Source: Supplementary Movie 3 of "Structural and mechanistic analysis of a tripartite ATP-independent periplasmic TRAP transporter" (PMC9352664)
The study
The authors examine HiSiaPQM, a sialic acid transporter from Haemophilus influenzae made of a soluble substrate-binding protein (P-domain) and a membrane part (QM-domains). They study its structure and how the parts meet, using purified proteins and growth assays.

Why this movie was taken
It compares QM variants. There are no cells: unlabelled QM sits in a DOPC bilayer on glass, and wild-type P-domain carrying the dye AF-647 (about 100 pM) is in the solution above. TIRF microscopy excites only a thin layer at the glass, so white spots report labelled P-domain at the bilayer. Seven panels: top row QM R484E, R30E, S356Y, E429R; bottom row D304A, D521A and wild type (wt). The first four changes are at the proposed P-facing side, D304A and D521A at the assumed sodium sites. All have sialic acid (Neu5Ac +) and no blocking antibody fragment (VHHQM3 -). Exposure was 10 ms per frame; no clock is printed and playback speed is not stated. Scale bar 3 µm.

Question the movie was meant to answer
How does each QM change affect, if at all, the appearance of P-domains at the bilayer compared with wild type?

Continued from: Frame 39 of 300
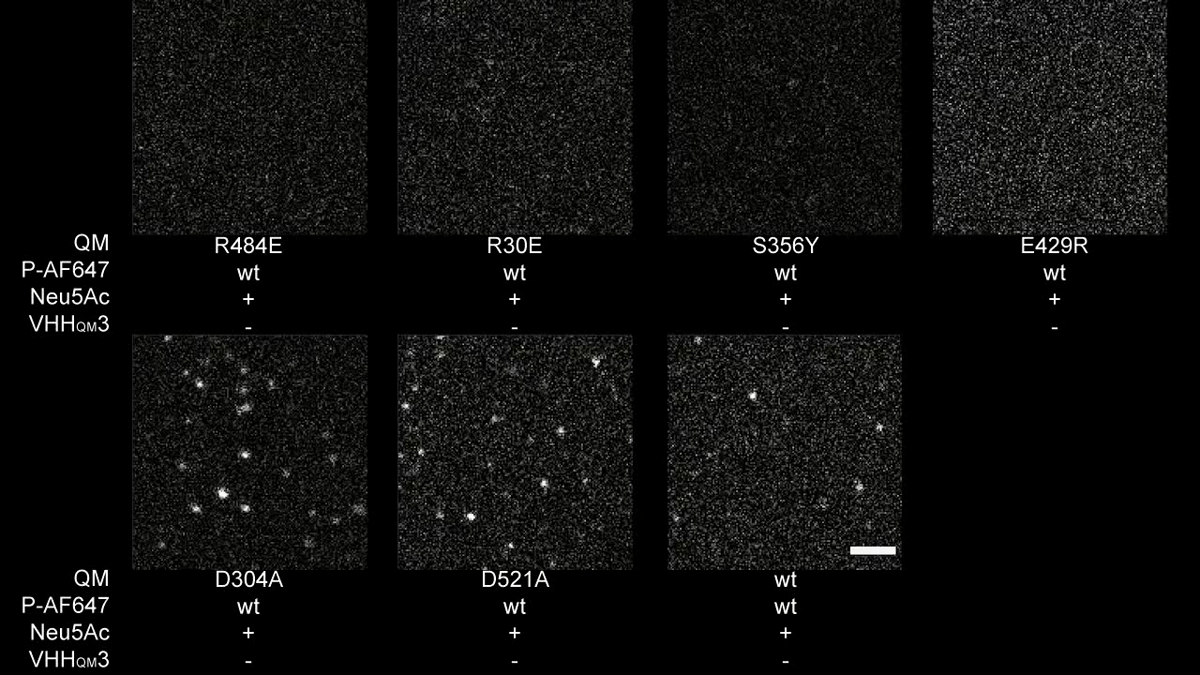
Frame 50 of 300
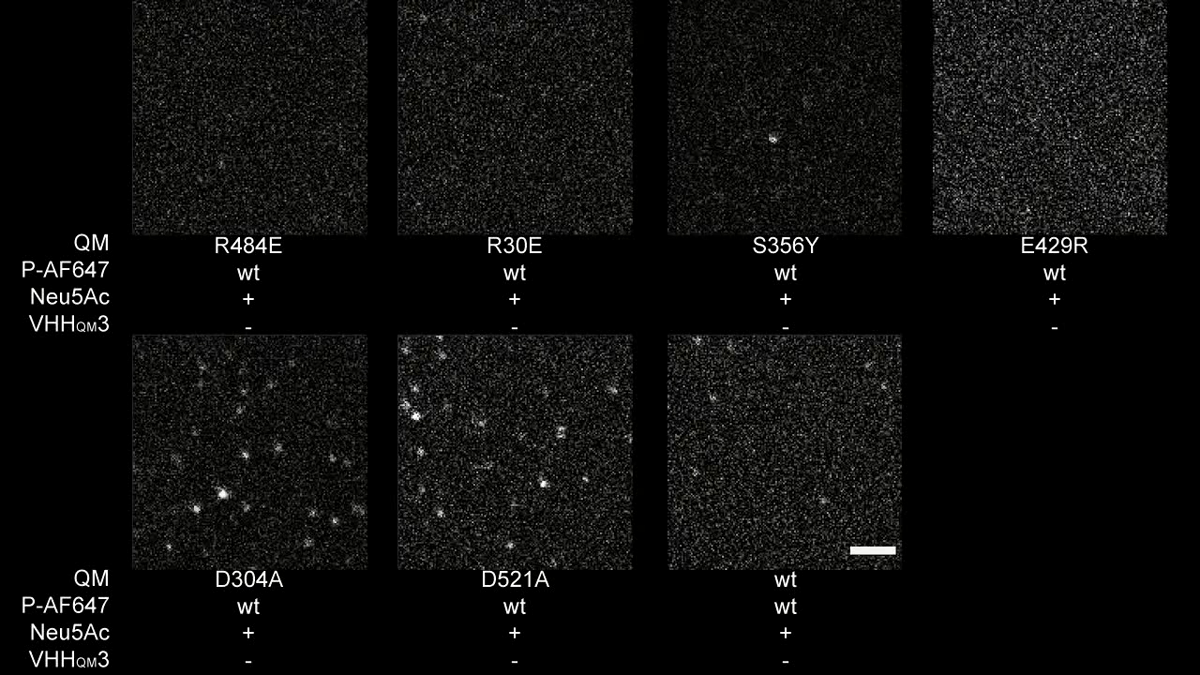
P-domain signal returns to the S356Y bilayer at a place used before. A compact spot switches on in frame 43 and holds its place through 50, at least eight exposures. It lies within about 0.05 µm of the brightest P-domain of frames 1 to 11 and is nearly as bright. A dye leaving a dark state of about thirty exposures, or a second P-domain on the same pinned QM or sticky patch, would explain it better than capture at a random place. It therefore tells us little about how often S356Y captures P-domain.

Wild-type QM meanwhile loses P-domains faster than it replaces them. The bright upper molecule is gone by 45 and the right-edge one by 50, leaving weak signals, including one since 46 at an upper-left site occupied in the first exposures. With unbinding, bleaching and small numbers all possible, this dip need not mean weaker affinity.

D521A loses its bright lower-left P-domain by 43, but its left-edge one is back from frame 40 apart from brief gaps. D304A keeps its brightest P-domain while two in its upper field fade. R484E shows only a faint signal in 48–50; R30E and E429R show no convincing P-domain.

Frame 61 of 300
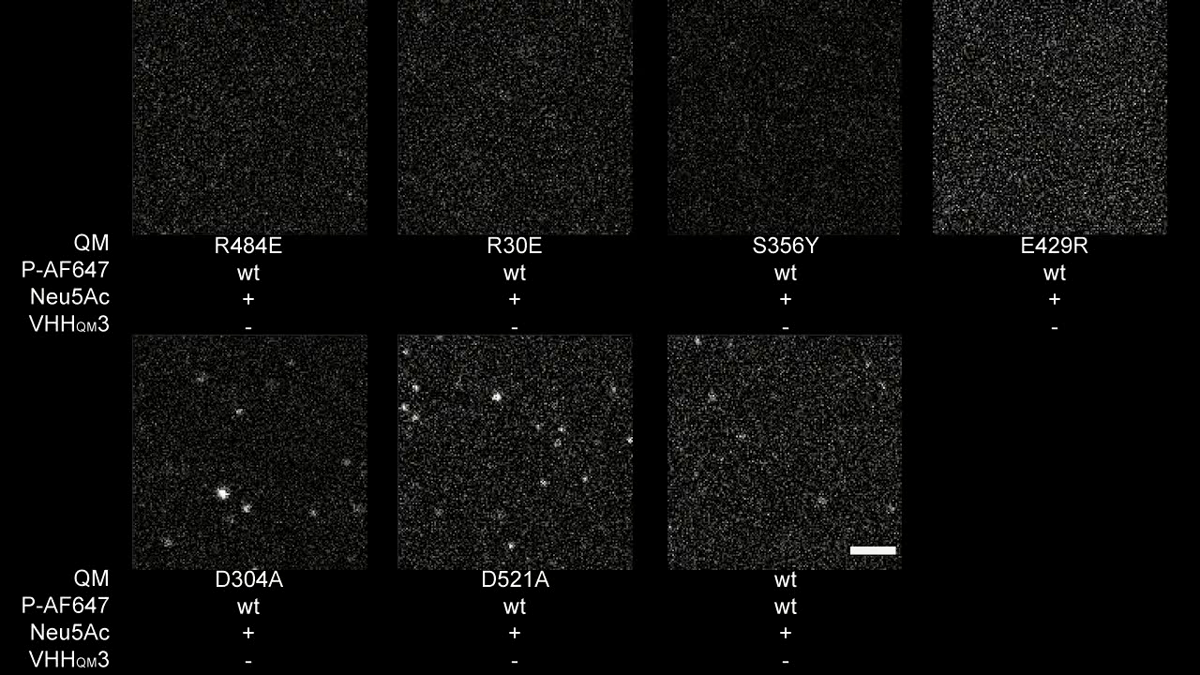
P-domain signal is lost again at S356Y: the spot regained in frame 43 stays at one position through 55, weakens in 56 and is gone by 57, a stretch of roughly a dozen exposures, as long as the same site's first visible spell. A dye switching on and off at one fixed molecule would look like this, and so would two visits of similar length; nothing replaces it by 61.

D521A still gains P-domain. A bright one settles in its upper middle at 57, where none stood out before, and remains through 61. The brightest of the left-edge group goes nearly dark for single exposures at 44 and 49, recovers fully each time, and fades at 58. Those in-place recoveries favour dye blinking over exchange.

D304A thins out, losing a lower-left P-domain by 52 and several others by 61. Its brightest signal endures far above the rest, so it may be several P-domains together or a stuck aggregate rather than one docked molecule. Wild type stays sparse, with a few weak P-domains holding their places. R484E keeps only dim fixed signals, while R30E and E429R show no convincing stay.

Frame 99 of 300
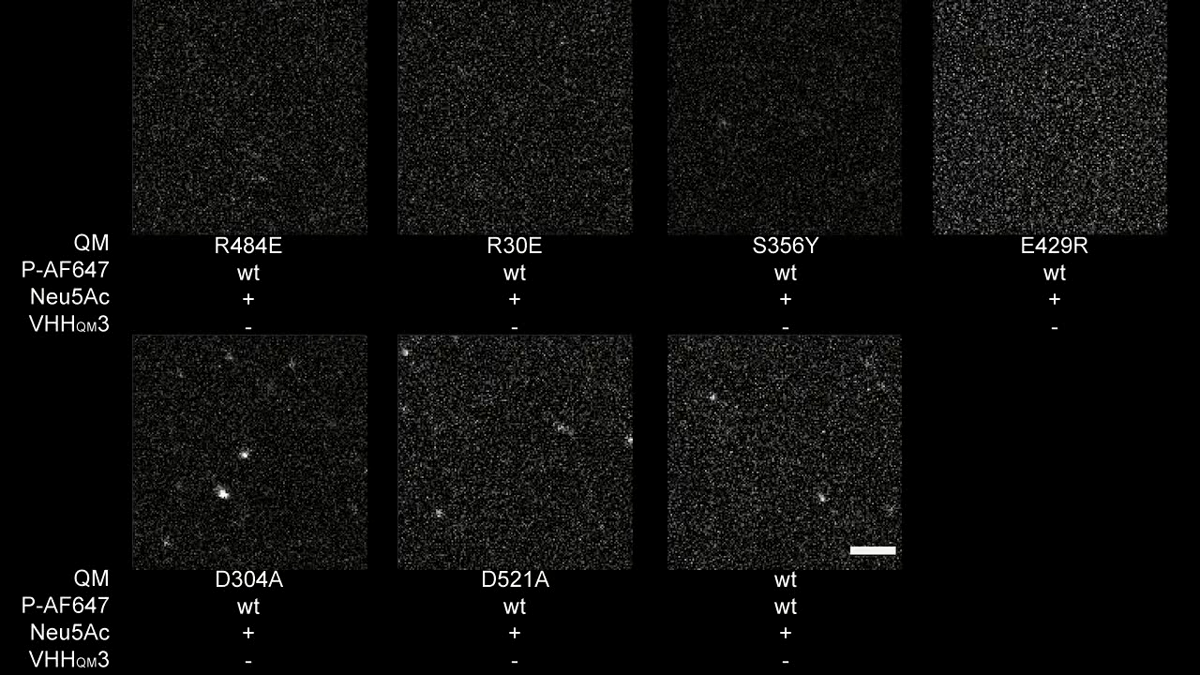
P-domain on D521A is now being lost faster than it is replaced, leaving about five visible molecules from roughly a dozen at frame 61. The left-edge group mostly clears by 74, and a bright P-domain near the bottom is gone by then. The upper-middle one dims at 74, brightens again by 86 and, like a lower central one, disappears between 93 and 99. One possible explanation is that P-domains gathered before illumination are bleaching faster than fresh ones arrive from the dilute solution, so this decline need not mean weaker docking.

D304A regains a P-domain above its brightest signal at 81, and it remains at 99. It returns to the spot of one lost at 51, so a dye recovering from a long dark state is as likely as new capture. The brightest signal fades only slowly, which supports a multi-dye cluster.

Wild-type QM hosts both patterns: two sites are occupied in most sampled frames, while two lower-left visitors are brief, one at 79 to 82 and one at 74 to 82. S356Y shows a faint signal left of centre at 99, where a dim one has recurred since the start. R484E has a faint visitor around 89 to 95; R30E and E429R show no convincing stay.

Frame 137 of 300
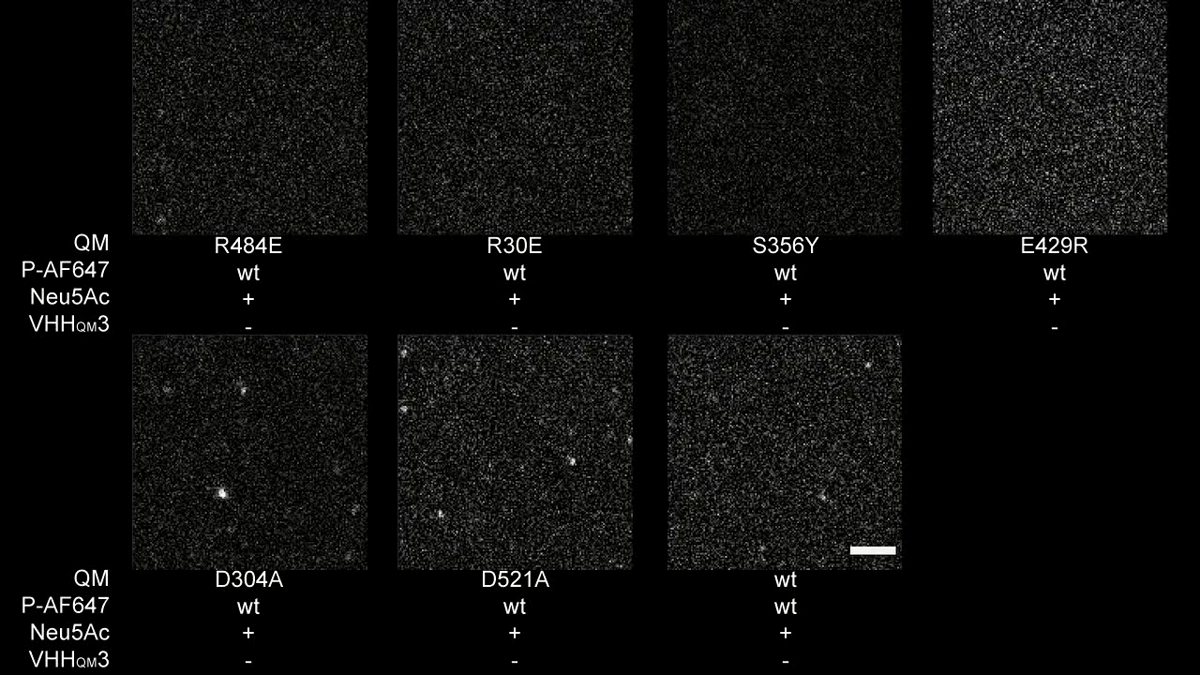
P-domain gains and losses now roughly balance on D521A, which still holds about five or six molecules. The steep decline I described at frame 99 has therefore not continued, which weakens unreplaced bleaching as the whole explanation. One bright P-domain appears right of centre at 127 and holds to 137, about 0.1 µm from one seen in the first exposures, while a neighbouring signal above it weakens. Several edge and lower-left molecules stay put.

D304A regains a P-domain in its upper field at 110, exactly where one was lost at 51, and keeps it. It loses the one above its brightest signal after 136, an unbroken stay of 56 exposures since 81. Wild-type QM's upper-left P-domain fades by 137, while an upper-right site remains occupied.

S356Y's faint left-of-centre signal flares again at 110 to 112. A bright spot shows nearer the centre in frame 120 alone, a visit of one exposure. R484E gains a P-domain that appears at the lower edge in 119 and is followed almost exposure by exposure to 137 as it wanders about a micrometre inward, so it is held at the bilayer but not fixed to glass. R30E and E429R show no convincing stay.

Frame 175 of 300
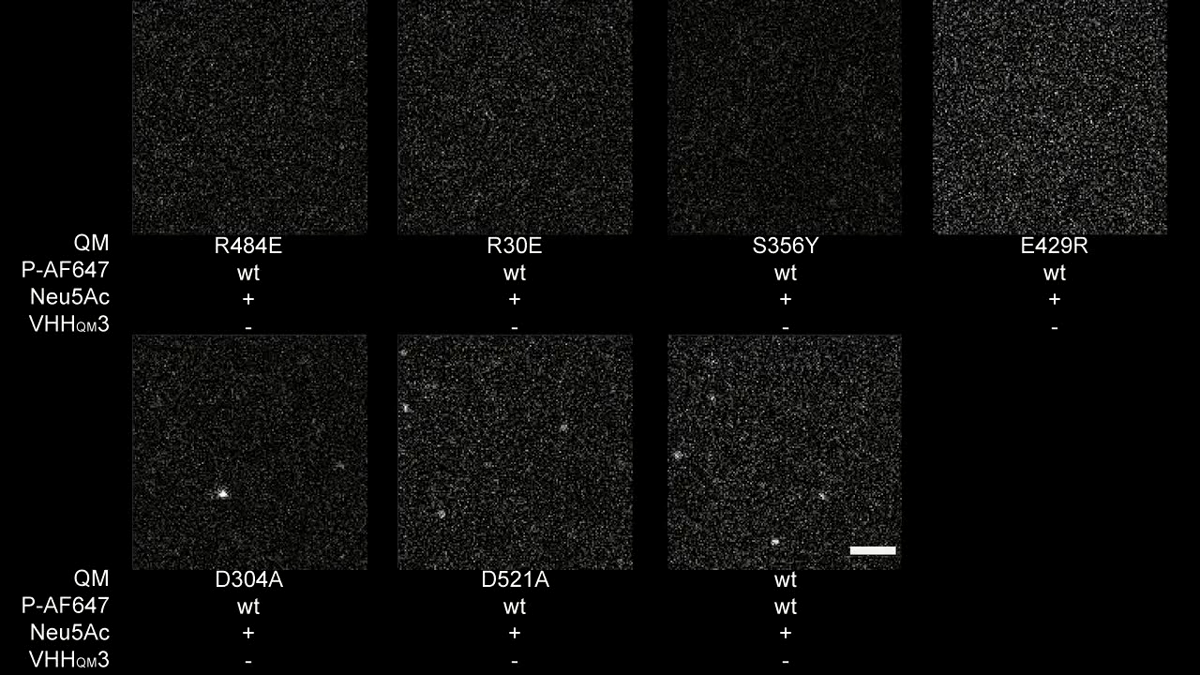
P-domain signals keep switching at the permissive bilayers, and by frame 175 wild-type QM holds about as many molecules as D521A, so their ranking shifts by chance at such small numbers. D521A shows a bright lower-central P-domain from 149 to 163. It sits where one shone until 41, so an old dye may have recovered or pinned QM been revisited. Its right-of-centre molecule lasts through 174, a stay of 48 exposures that ends by unbinding or bleaching.

Wild type loses its upper-right P-domain by 156 but gains one near the left edge and another low in the field by 175. Signal recurs at one upper-left site, so the loss I reported there may have been blinking or rebinding. D304A's upper P-domain, held since 110, is gone by 156; its probable cluster remains.

R484E's wandering P-domain proves long-lived. It drifts around the lower left until about 160, moves to the left edge by 167 and is still there at 175, a net path of about 3 µm since 119. One molecule riding mobile QM or lipid, then becoming pinned, explains this better than separate visits. R30E, S356Y and E429R show no convincing stay.

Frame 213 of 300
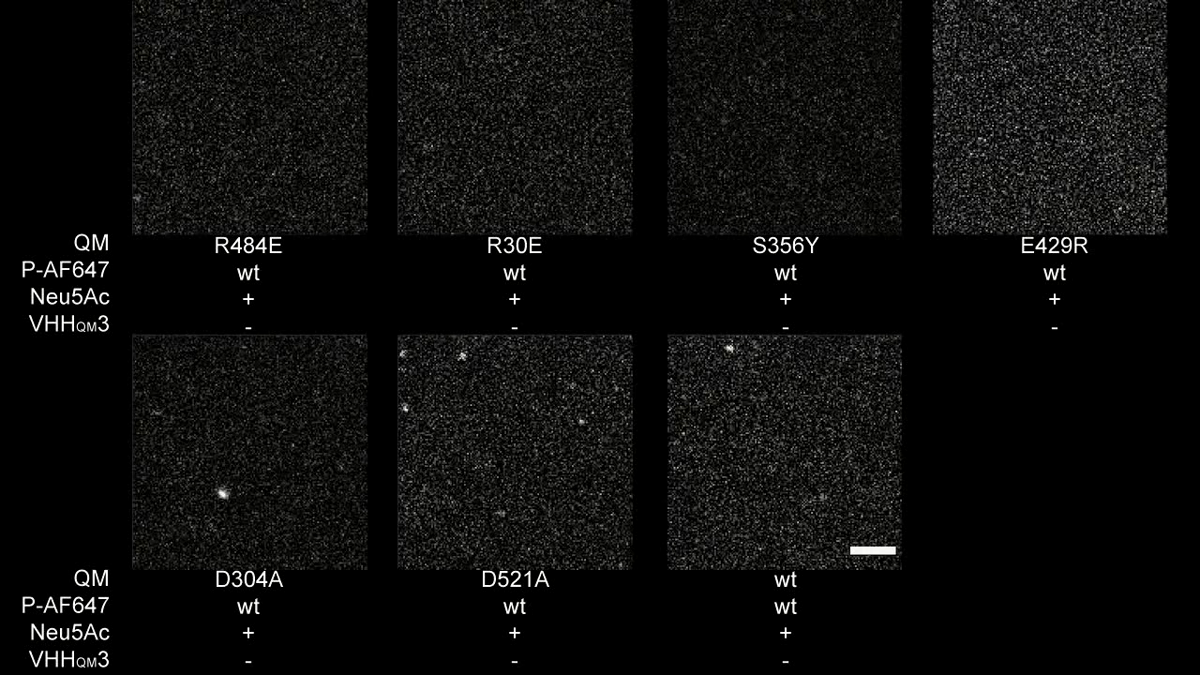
P-domain thins out on wild-type QM within a few exposures, then starts to return. The left-edge and upper-left molecules are gone by frame 181 and the low one by 188, leaving one right-sided site that weakens. A P-domain visits above centre from 205 to 208. From 208 to 212 signal reappears at the site of the brightest P-domain of frame 1, and another shines at the top from 211, again near an early site. Such returns could be dyes recovering or pinned QM revisited. Wild type's brief near-parity with D521A was therefore a chance swing.

D521A loses its lower-left P-domain between 194 and 200 but gains one near the top, which settles by 194 and remains through 213. Its right-of-centre signal lies about a micrometre farther right from 185, either a moving P-domain or a replacement, then fades at 207 and returns in place, favouring blinking. D304A holds an upper-left P-domain throughout this interval, shifting slightly by 213; its probable cluster endures.

R484E's P-domain stays at the left edge in nearly every exposure, now within about 0.1 µm, so it looks pinned, specifically or not. S356Y shows only faint signals around 181; R30E and E429R show no convincing stay.

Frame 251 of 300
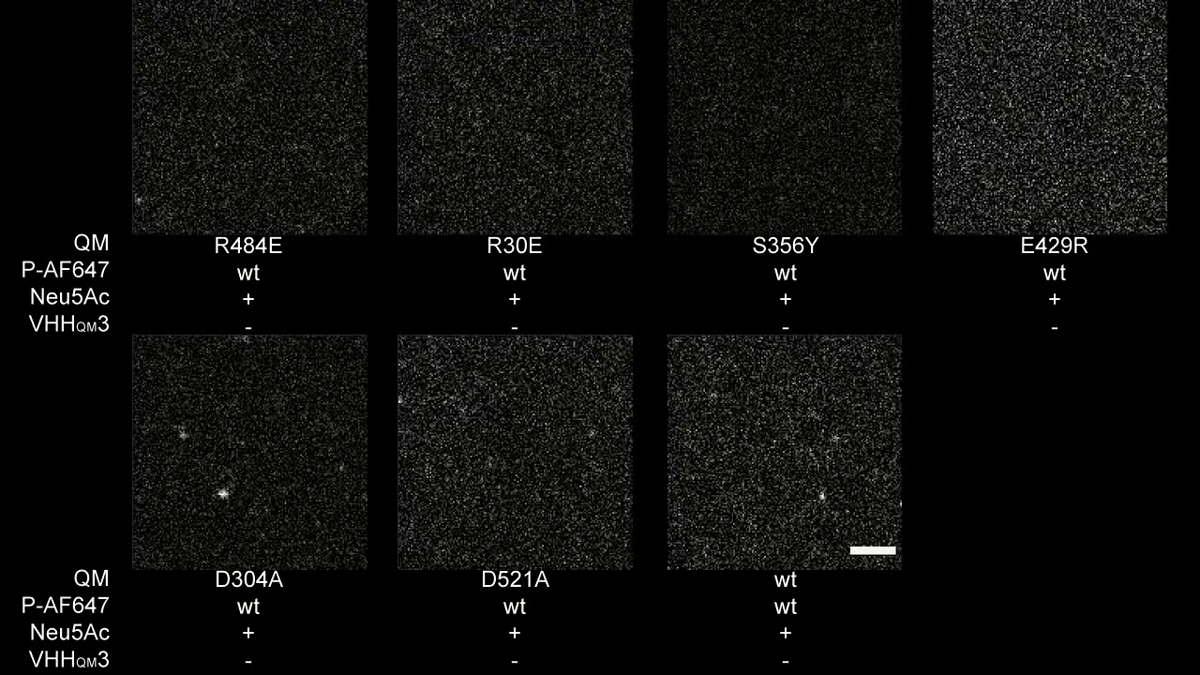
P-domain on D521A falls to its sparsest level so far, while D304A and wild type keep theirs. D521A's top P-domain holds through frame 226, weakens at 232 and is gone by 237. By 251 only weak left-edge and right-sided signals remain. Two neighbouring right-sided sites there dim and recover in place, favouring blinking or repeated docking.

Wild type loses its top P-domain by 217 and hosts a brief visitor from 221 to 224. A right-sided site is dark from 226 to 230, returns by 231 and strengthens to 251. Above it, a strikingly bright P-domain from 243, strongest at 245, fades by 251. It lies within 0.05 µm of wild type's brightest P-domain of frame 1, so dye recovery or a revisited site fits better than a random landing.

D304A's upper-left P-domain wanders about 2 µm inward between 213 and 240, mostly from 222 to 232, and then slows. It is probably bound to mobile QM or lipid.

S356Y receives one visitor at its lower edge, dim from about 225, bright from 231 to 236 and gone by 238, so stays of about a dozen exposures still occur. R484E's P-domain remains at the left edge through 251, perhaps stuck. R30E and E429R show no convincing stay.

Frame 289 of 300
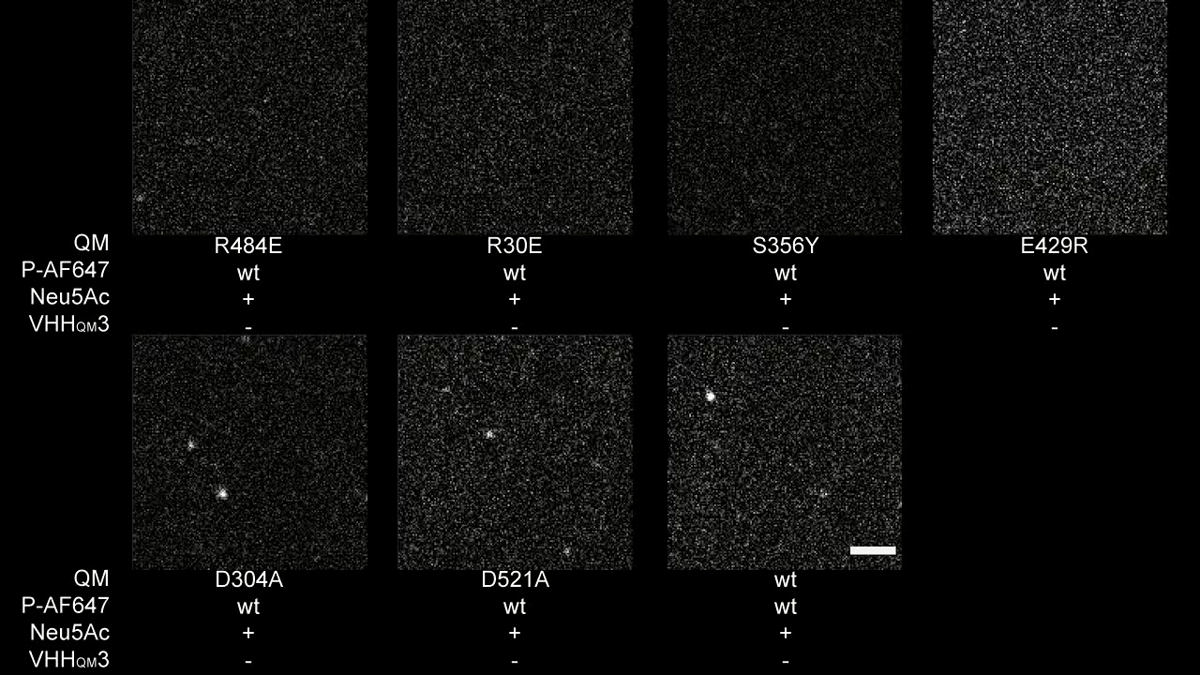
P-domain signals repopulate D521A after its low point, so late in the movie QM lacking this presumed sodium-site aspartate still shows occupied sites. One strengthens near mid-field by frame 257 and is gone by 276. A second appears about two micrometres above it by 270 and stays through 289, while another near the lower edge persists from about 260. The second lies about 0.1 µm from a P-domain seen until frame 15, so a recovered dye or revisited QM is as likely as new capture.

On wild-type QM, an upper-left site grows from faint at 251 to very bright at 270, dims at 283 and flares again at 289. Several P-domains or dyes at one place, or blinking, fit better than one steadily emitting molecule.

D304A's upper-left P-domain wanders by roughly a further micrometre while its neighbouring probable cluster stays fixed, so it probably rides mobile QM or lipid rather than glass.

R484E keeps its pinned left-edge P-domain, while R30E, S356Y and E429R show no convincing stay. The P-facing changes thus still show few capture events, although QM density remains unseen.

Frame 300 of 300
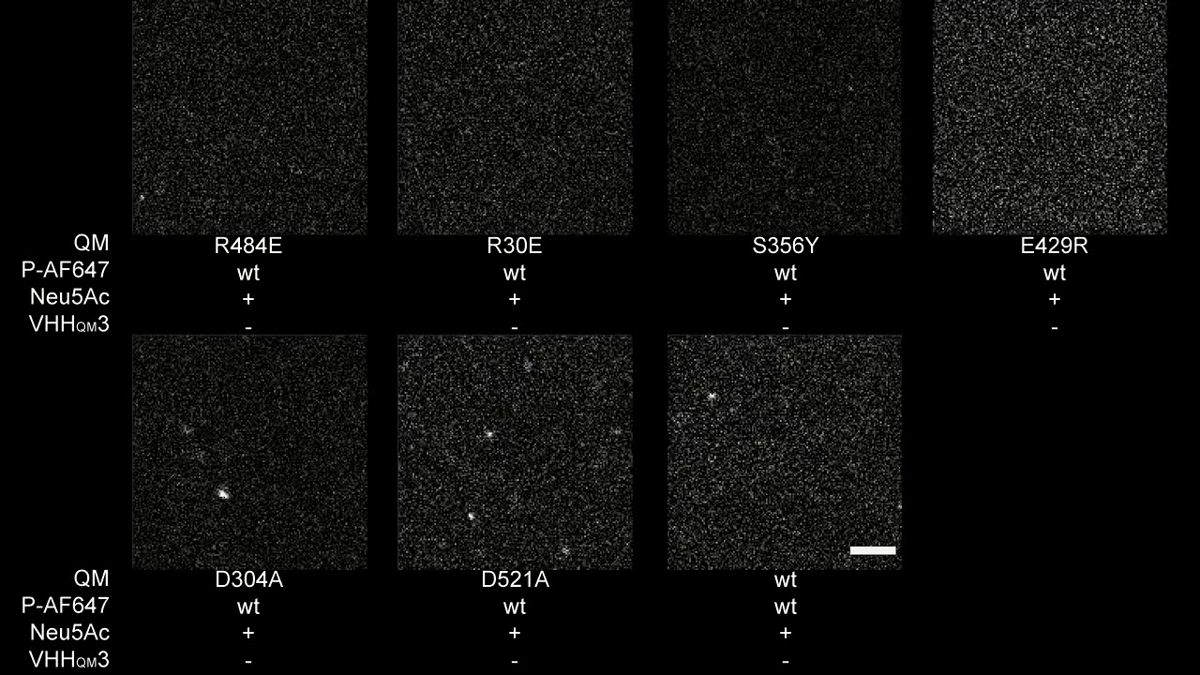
P-domain at one wild-type site now probably shows dye switching more than exchange. The bright upper-left signal is lost by frame 295, barely detectable at 296, very bright at 298 and dim again at 300, always in one place. Several independent dyes would rarely go dark together, so I now favour one or a few blinking dyes over the larger group I suggested; repeated docking at so dilute a concentration is less likely. A wild-type P-domain at the right edge is present from 291 to 298, then faint.

D521A keeps its mid-field P-domain throughout, and a lower-left one lights up in frame 300, exactly where P-domains shone until 41 and from 149 to 163. D304A's mobile molecule fades beside its fixed probable cluster. R484E's left-edge P-domain survives to the end, while S356Y, R30E and E429R show no convincing stay.

Overall, the presumed sodium-site changes still allow P-domain to gather, whereas the P-facing changes show far fewer, consistent with impaired docking. Unseen QM density and possible nonspecific sticking limit that reading.

